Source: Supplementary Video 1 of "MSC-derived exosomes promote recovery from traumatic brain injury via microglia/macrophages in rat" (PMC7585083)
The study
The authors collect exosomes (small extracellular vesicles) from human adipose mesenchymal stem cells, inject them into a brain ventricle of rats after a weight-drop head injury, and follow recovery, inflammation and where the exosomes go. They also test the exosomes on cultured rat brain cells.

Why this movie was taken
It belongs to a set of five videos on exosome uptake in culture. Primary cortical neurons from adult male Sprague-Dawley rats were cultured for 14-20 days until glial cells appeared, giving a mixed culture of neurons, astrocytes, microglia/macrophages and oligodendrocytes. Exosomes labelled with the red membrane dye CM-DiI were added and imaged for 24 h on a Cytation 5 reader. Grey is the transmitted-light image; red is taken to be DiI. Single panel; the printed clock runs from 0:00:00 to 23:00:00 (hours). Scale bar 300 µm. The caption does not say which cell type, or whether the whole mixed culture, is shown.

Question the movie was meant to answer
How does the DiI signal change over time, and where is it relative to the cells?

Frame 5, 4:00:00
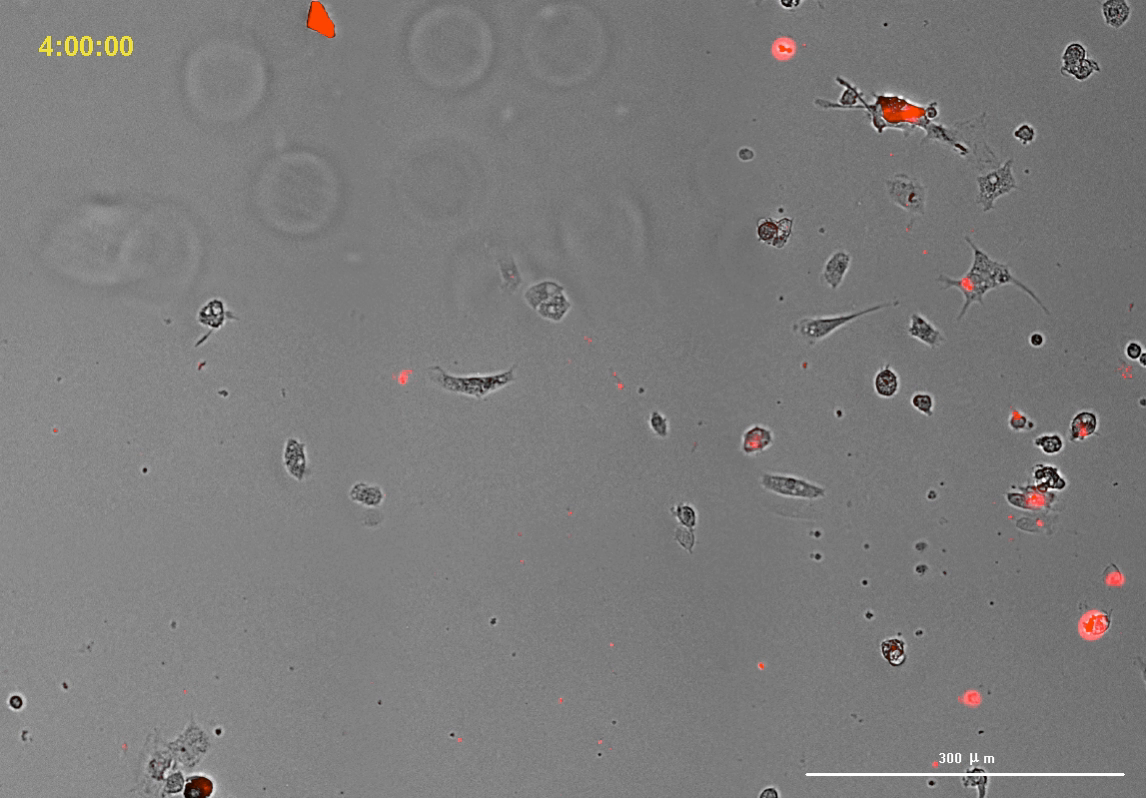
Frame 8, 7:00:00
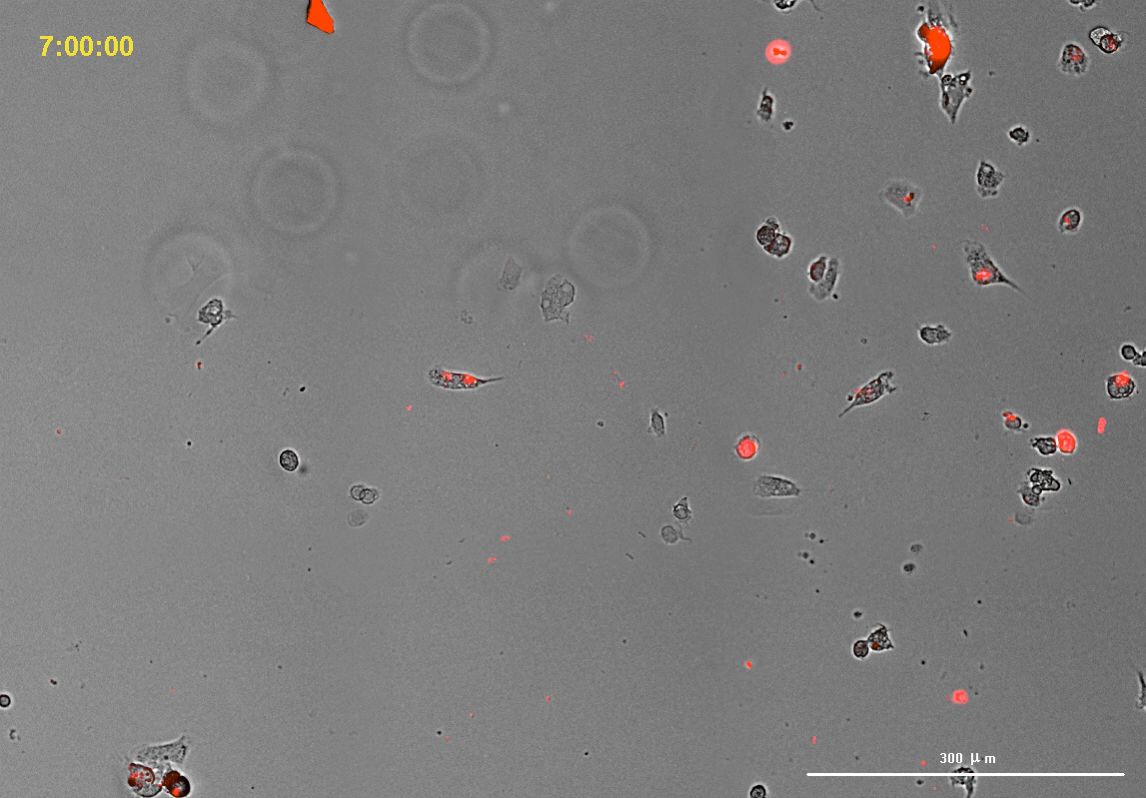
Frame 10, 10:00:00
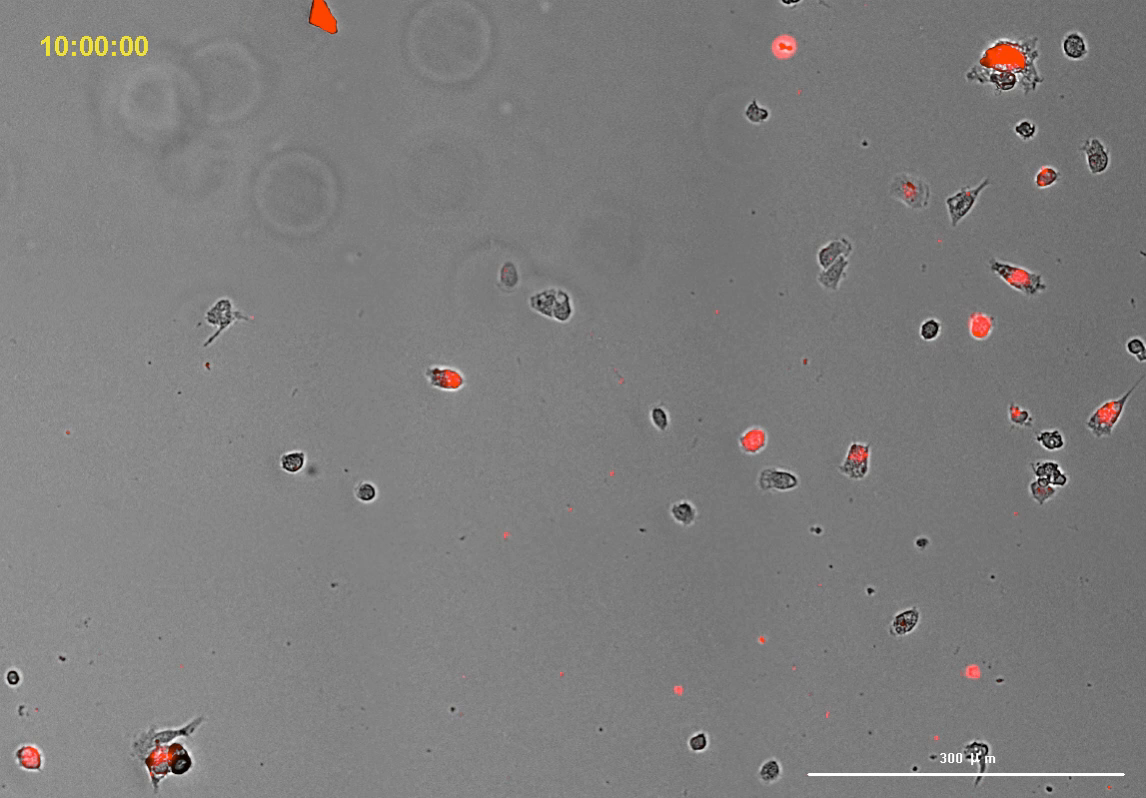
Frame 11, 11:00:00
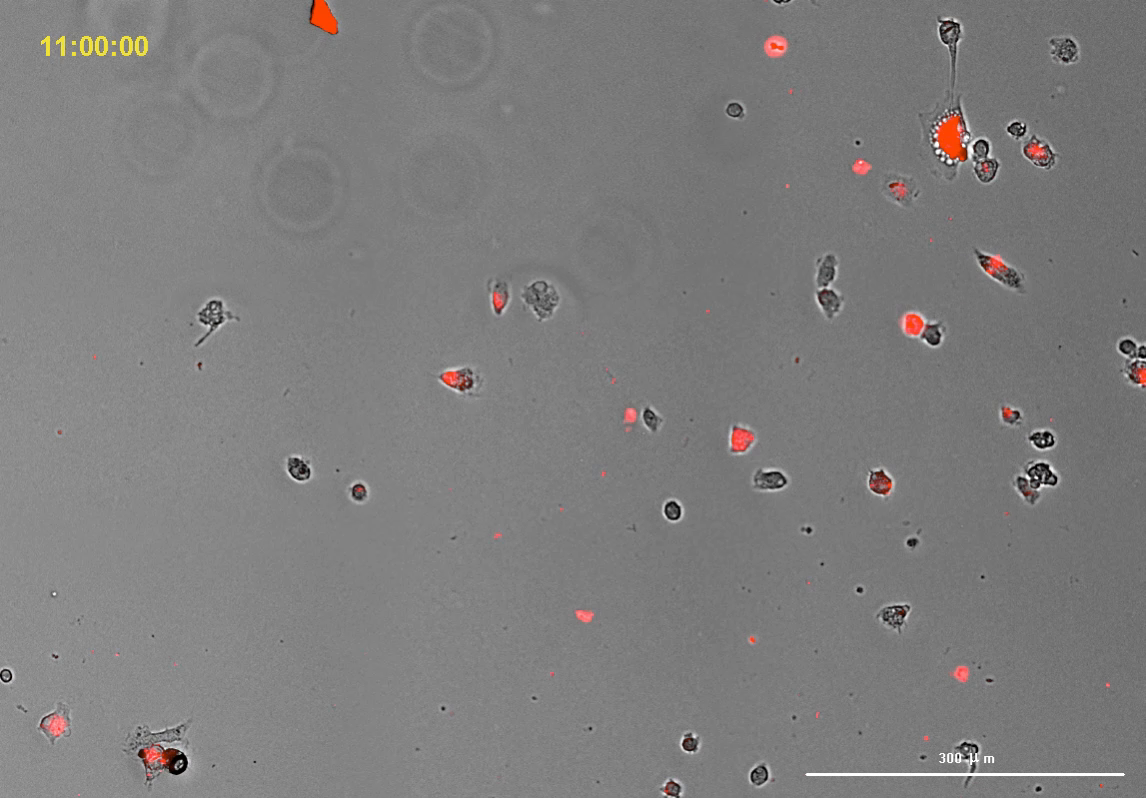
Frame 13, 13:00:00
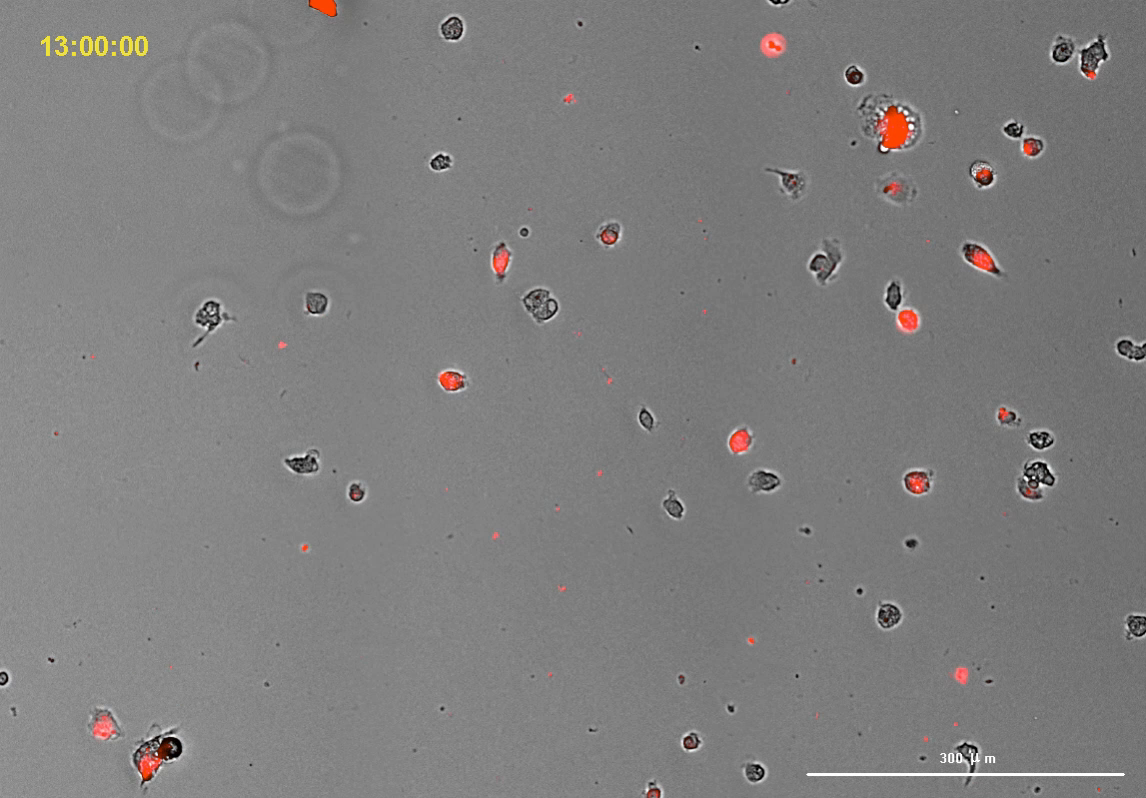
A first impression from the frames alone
The strongest label repeatedly occurs with refractile spherules, suggesting lipid-rich debris as a DiI carrier. Seen: at 3 h only, a cluster of bright refractile beads and intensely labelled bodies lies in the lower right. The large cell shows rounded bright bodies around its intense inclusion at 11-14 h, and a refractile sphere accompanies the labelled body at lower left. Established: adult brain tissue is rich in myelin, myelin debris is refractile, lipophilic dyes can partition into lipid-rich particles, and macrophages that ingest myelin become foamy. Inference: some strongly labelled clumps may be culture debris that absorbed dye, so the cells may be clearing debris rather than exosomes. The three cases need not share one cause, and dead cells or dye aggregates would also fit.

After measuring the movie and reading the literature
Red dye gathers beside bright droplets, not inside
The brightest red bodies do sit beside shiny round droplets or cells in three places, but the droplets are mostly not visibly red, and in one cell a black lump already inside turns red about three hours after imaging begins, so the movie does not show fatty debris carrying the dye.

What cannot be tested comes first. There is no dye-only well, no myelin, lipid, exosome or death marker, and no separate fluorescence channel. What the red material is stays unknown.

The first reader saw the brightest red material beside shiny spheres and suggested that fatty brain debris had soaked up dye. All three named structures exist; the inference is weak.

At 3 h a clump of smooth, cell-sized bright spheres with two saturated red bodies lies on a cell unlabelled an hour earlier. By 4 h most has gone, leaving one sphere and a small red spot. Rounded or dying cells fit better than myelin fragments, by size and shape only.

The upper-right cell is the most informative, and it is one cell. Its jet-black inclusion keeps its size, has little red for 3 h, then reddens from one side to saturation. A neighbour's dark inclusion did not rise at that step, so display gain is not the cause. The conspicuous ring of spherules is seen only at 11-14 h. Its spherule pixels are mostly not visibly red, though up to 10% are.

Other evidence pulls the other way. The lower-left sphere was partly red from the start. The neighbour's small inclusion did not repeat the rise clearly. No other movie showed a large black inclusion turning red in the frames sampled. Labelled objects still have bright spots more often than others after the named structures are removed, 29/226 against 21/566, though these are repeated views of the same objects, the size-matched test gives P 0.08, and the amount of red does not follow refractility.

There is a display trap: each pixel seems to show the stronger of grey and red. Weak label is visible only on dark bodies and hidden on white ones, so spherules may hold some dye.

In Video 3, one vacuole-filled cell gains red between its white vacuoles while one granular neighbour has none in eight of eight sampled frames. Videos 2 and 4 show granular cells gaining label by eye.

The likeliest account is ordinary: phagocytes holding debris or dying cells also gather DiI material nearby. The paper plots DiI by cell type and shows little overlap with myelin basic protein, without discussing these structures. Vesicle uptake by microglia, dye transfer without vesicles and dye in dead cells are known. What is left is one inclusion in one cell.

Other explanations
A. First reader's reading, lipid or myelin debris absorbs dye and is eaten (about 15%). For: an opaque body becomes strongly red; the remaining association at OR 3.8; lipophilic dye can move with non-vesicle material. Against: little red for 3 h then a one-sided rise, when the body is already with a cell; spherules mostly not visibly red; a granular Video 3 neighbour and a Video 4 oval body with 0 red pixels in 8 of 8 sampled frames each.
B. Dye aggregates or precipitates landing on cells or engulfed (about 18% for the brightest bodies). For: saturated angular body at the top edge from 0 h; saturated static discs in Videos 1 and 4; no dye-only culture control in the Methods passages read. Against: the large inclusion is black but hardly red for 3 h. An aggregate joining it at 3-4 h is not excluded.
C. Dead or dying dye-loaded cells as the main carrier (about 12%; most plausible for the 3 h cluster). For: cell-sized smooth spheres beside red bodies; DiI is retained in dead cells. Against: no viability marker.
D. Display artefact. The overlay shows weak label only on dark bodies, so part of the link with dark material is artefactual; it does not produce a rise from 50 to 248 in a body that stays black.

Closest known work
Nearest in set-up: PMC10313565 (opened, passages). DiI-labelled brain vesicles enter microglia more than astrocytes and reach endo-lysosomes; a supernatant-dye control gave no signal (data not shown there). Same dye class and cell type; prior debris load is not addressed in the passages read.
Nearest for the concern: PMC5699187 (opened, passages), lipophilic dyes reach cells through lipoproteins and proteins without vesicles; other dyes and cells. PMC12087298 (opened, passages), PKH26-protein particles mimic labelled vesicles. PMC10353338 (opened, passages), DiI transfers between cells and stays in dead cells.
PMC13277444, PMC7384221 (search listing only): foamy phagocytes after myelin uptake.
Left as new: one pre-existing opaque inclusion becoming a dye site, n = 1.

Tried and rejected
Spherules as main carriers: bright pixels mostly not visibly red, limited by the overlay. Global gain change at 3-5 h: neighbour's dark inclusion did not rise; the saturated crystal and disc could not test gain. Strength of label scaling with refractility: rho -0.06 after exclusions, although presence remains associated at OR 3.8. Counting bright spots round the inclusion: 7-32 per frame with no clean rise because halos count (18 at 0 h, 31 at 11 h), so spherule timing rests on viewing. Automated counts in Videos 2-5 were contaminated by clocks and drawn circles; fixed small boxes were used, which may miss part of a moving cell. Cluster feeding the upper-right cell: about 500 px apart, no contact seen.

